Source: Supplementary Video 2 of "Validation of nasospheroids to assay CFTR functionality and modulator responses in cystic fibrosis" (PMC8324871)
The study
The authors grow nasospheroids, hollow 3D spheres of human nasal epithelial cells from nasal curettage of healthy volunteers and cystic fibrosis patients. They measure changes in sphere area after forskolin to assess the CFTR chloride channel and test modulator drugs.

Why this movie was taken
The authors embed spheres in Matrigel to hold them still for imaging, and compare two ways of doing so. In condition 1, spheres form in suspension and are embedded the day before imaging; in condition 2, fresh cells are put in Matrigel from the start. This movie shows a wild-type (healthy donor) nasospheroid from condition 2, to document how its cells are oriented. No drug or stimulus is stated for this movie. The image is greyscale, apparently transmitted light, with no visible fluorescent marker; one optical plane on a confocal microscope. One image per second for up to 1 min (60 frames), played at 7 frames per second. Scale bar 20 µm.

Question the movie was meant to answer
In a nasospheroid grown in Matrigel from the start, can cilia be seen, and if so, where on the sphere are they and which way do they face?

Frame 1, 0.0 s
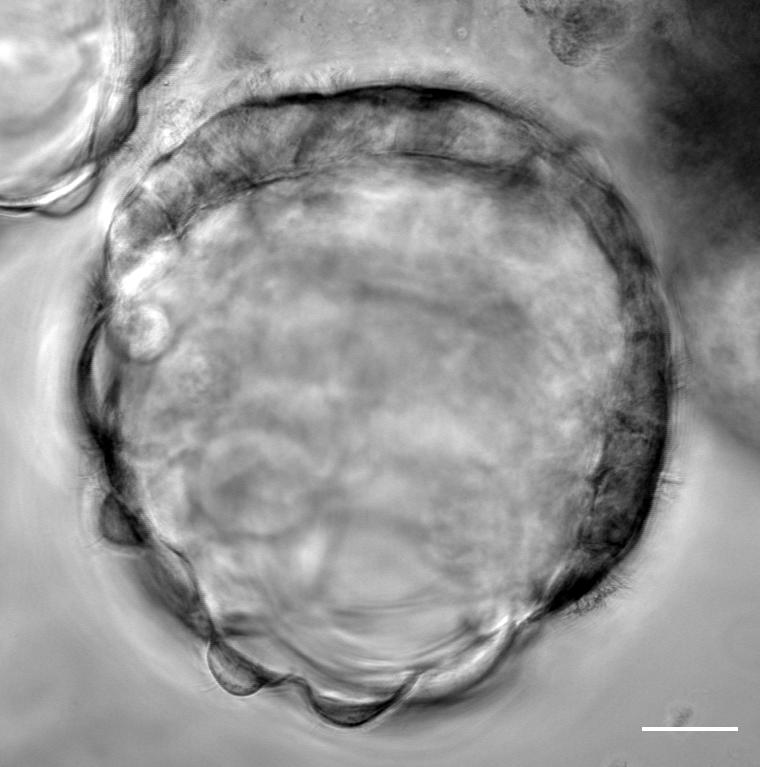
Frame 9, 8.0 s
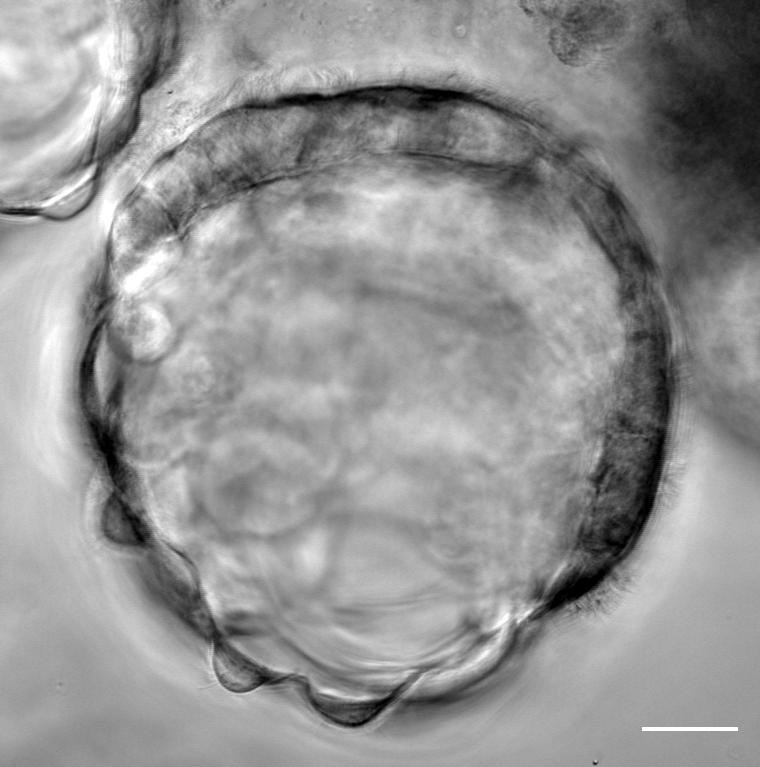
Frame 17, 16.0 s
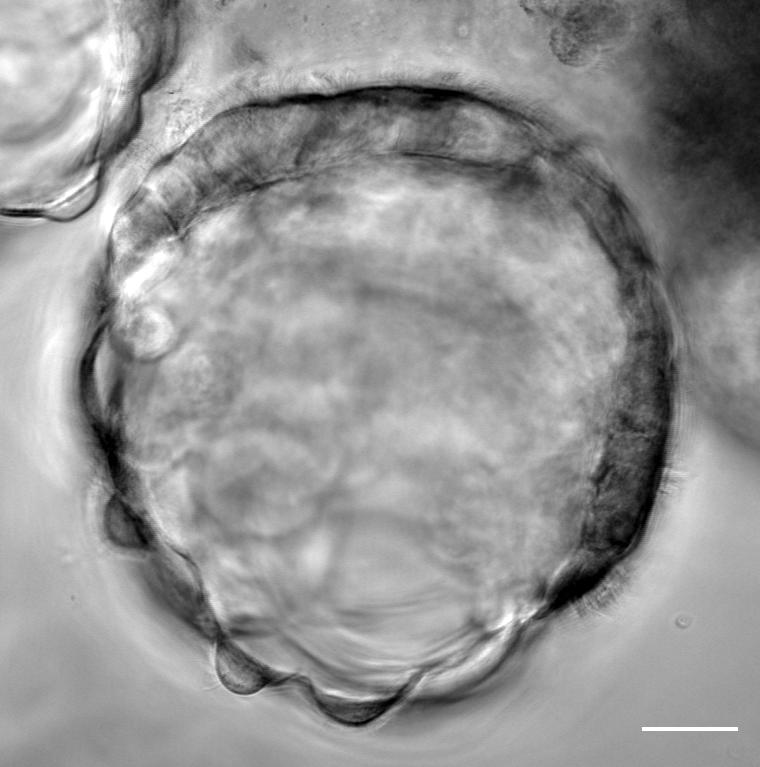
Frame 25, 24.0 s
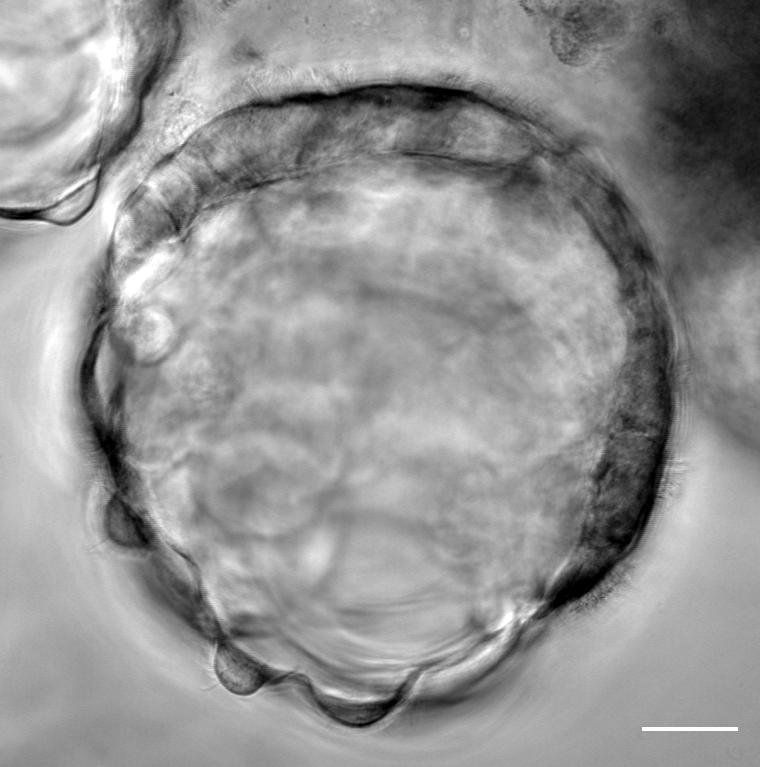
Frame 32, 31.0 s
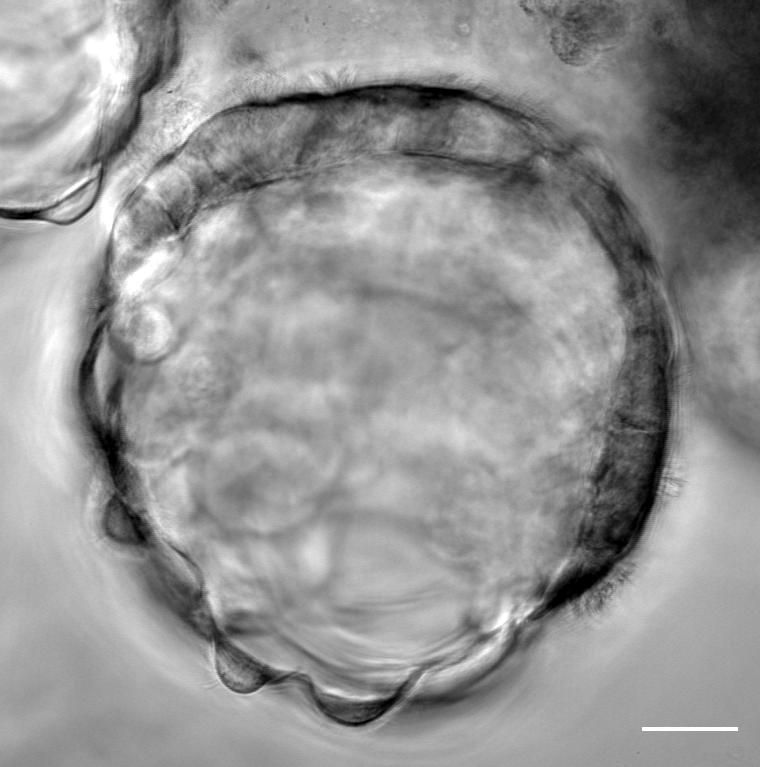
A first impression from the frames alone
A repeatable, accelerating current runs beside a sphere nominally grown in Matrigel. Seen: bodies follow nearly the same path at about 0-7 s (two), 8-16 s, 42-49 s and probably 57-59 s. They enter from below the sphere and pass outward and up beside the tufted wall, speeding up from about 2-4 to 6-10 µm/s as they approach it. The tuft changes shape throughout, while the wall and the debris clump barely move. Inference: this side is bathed in liquid or very loose gel, and the cilia probably pump it. That is unexpected for cells meant to be surrounded by gel. It matters for the assay because the apical face may sit in a stirred pocket and not against matrix, which could affect polarity cues, drug access and resistance to swelling. Bulk flow in the dish, or flow from the neighbouring sphere, could also contribute.

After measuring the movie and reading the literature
Debris streams past cilia of a "Matrigel-embedded" sphere
Free debris drifts up both lower sides of one nasal sphere described as held in gel, usually speeding up as it nears the wall, so these sides sit in liquid; the sphere's beating cilia are the likely but untested pump.

The claim that cilia drive this current lacks its key tests: arrested cilia, fast imaging and a dish-flow control cannot be had from these files. The one available comparison, Video 1, does not show the wall-ward acceleration.

What is seen is firm for one sphere. Nasospheroids carry cilia on the outside, and this one was grown in Matrigel. Debris near it should be held still if firm gel enclosed it. Instead, four bodies on the lower right (0-4, 0-7, 7-18 and 42-49 s) follow nearly one route toward and up beside the tufted wall. All four speed up, from about 2-5 to 8-9 µm/s, and their paths agree within 4-6 µm. A fifth at 57-59 s has three points. The wall and a debris clump hardly move, so this is not drift. The first reader's observation is confirmed.

A second stream climbs the lower left: three of three tracks, one nearly stalled far away and 7.7 µm/s near the wall, another turning out of the field. Eight specks above the sphere hold position, as in gel or stuck to something.

Flow fastest beside a wall suggests the wall drives it. Beads near human nasal cilia show this profile (PMC5510807). That, with changing tufts on the right, makes cilia the likely main pump here, about 65%.

Several measurements count against it. In Video 1, two main tracks slow as they approach a ciliated wall, as passive flow would. In this movie, one faint body 7-10 µm from the wall moves at only 4-5 µm/s, another slows closer in, and one over 30 µm away still moves at 3-5 µm/s. Left and right together correlate only weakly with distance (rho -0.40). Dish flow or the neighbouring sphere may contribute or dominate.

Liquid beside an 'embedded' sphere is less odd than it seems. Methods state that condition 2 spheres were collected, centrifuged and moved a day before imaging, with no re-embedding mentioned. Bodies drift beside the condition 1 sphere too.

The text, Figs 1 and 4 and the supplement legends that I read do not report flow. Supp. Fig. S2's image could not be displayed. Similar forskolin responses without Matrigel (Fig. S3 legend) argue against a large assay consequence. Spinning nasal spheroids (PMC5364668) and gel loss around apical-out nasal organoids (PMC10762242) are known.

What is left is modest: a real current beside one nominally embedded sphere, probably ordinary ciliary pumping.

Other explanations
1. Bulk dish flow, convection or evaporation as main cause: about 18%. For: both flanks stream the same way in the image, FR1 moves at 3-5 µm/s far from the wall, and Video 1 bodies drift past and slow near the wall as passive flow would. Against: left bodies stall far out, one turns, specks above are still, and 7 tracks speed up near the wall.
2. Neighbouring sphere or out-of-plane cilia as main pump: about 14%. For: L2 leaves just below the upper-left neighbour. Against: the right-hand stream is fastest beside this sphere's own tufts.
3. Stage drift, registration or repeated frames: under 1%.
4. Self-propelled cells or microbes: about 2%; bodies of different size and shape share one path.
5. Settling: under 1%; cannot explain turning or speeding.
On the liquid space itself: handling damage or no re-embedding (favoured, Methods), gel digestion by the cells, or gel loosened by cilia are not separable here.

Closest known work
Nearest: PMC5510807 (passages opened): nasal brushings in liquid, 195 beads at 0-254 µm/s (mean 42), fastest nearest the cilia. Same: nasal cilia, tracers, speed falling with distance. Differs: free clumps, high-speed video, faster flow.
PMC5364668 (passages opened): nasal spheroids with outward cilia, healthy ones often spin by ciliary movement. Differs: sphere moves; no tracked flow.
PMC9089294 (passages opened): apical-out airway organoids propelled by coordinated beating in suspension. Differs: no matrix, no tracers.
PMC10762242 (passages opened): apical-out nasal organoids in a hybrid hydrogel that degrades and may leave empty space. Differs: other gel, no flow in passages read.
PMC11714201 (passages opened): outward-ciliated organoids in 5% Matrigel; no flow in passages read.
Wijesekara 2022 iScience is cited in a check but was not found or opened.
Left as new: only a tracked current beside one sphere that is nominally in Matrigel.

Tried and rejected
Drift or sphere motion (rejected). A current confined to the lower right (rejected). A condition 2-only current (rejected, Video 1). Acceleration as a general feature of ciliated spheres (not supported: reversed in Video 1). A single speed-distance law for the whole fluid (not supported: B1, B2, FR1, and pooled rho -0.40). Uniform dish flow alone (disfavoured, not excluded). Automatic detection gave many false hits, so hand-seeded tracks were used, which can favour visible, near-plane bodies. One tracking run returned nothing and was repeated as a check. Beat direction not read: 1 frame/s aliases it.

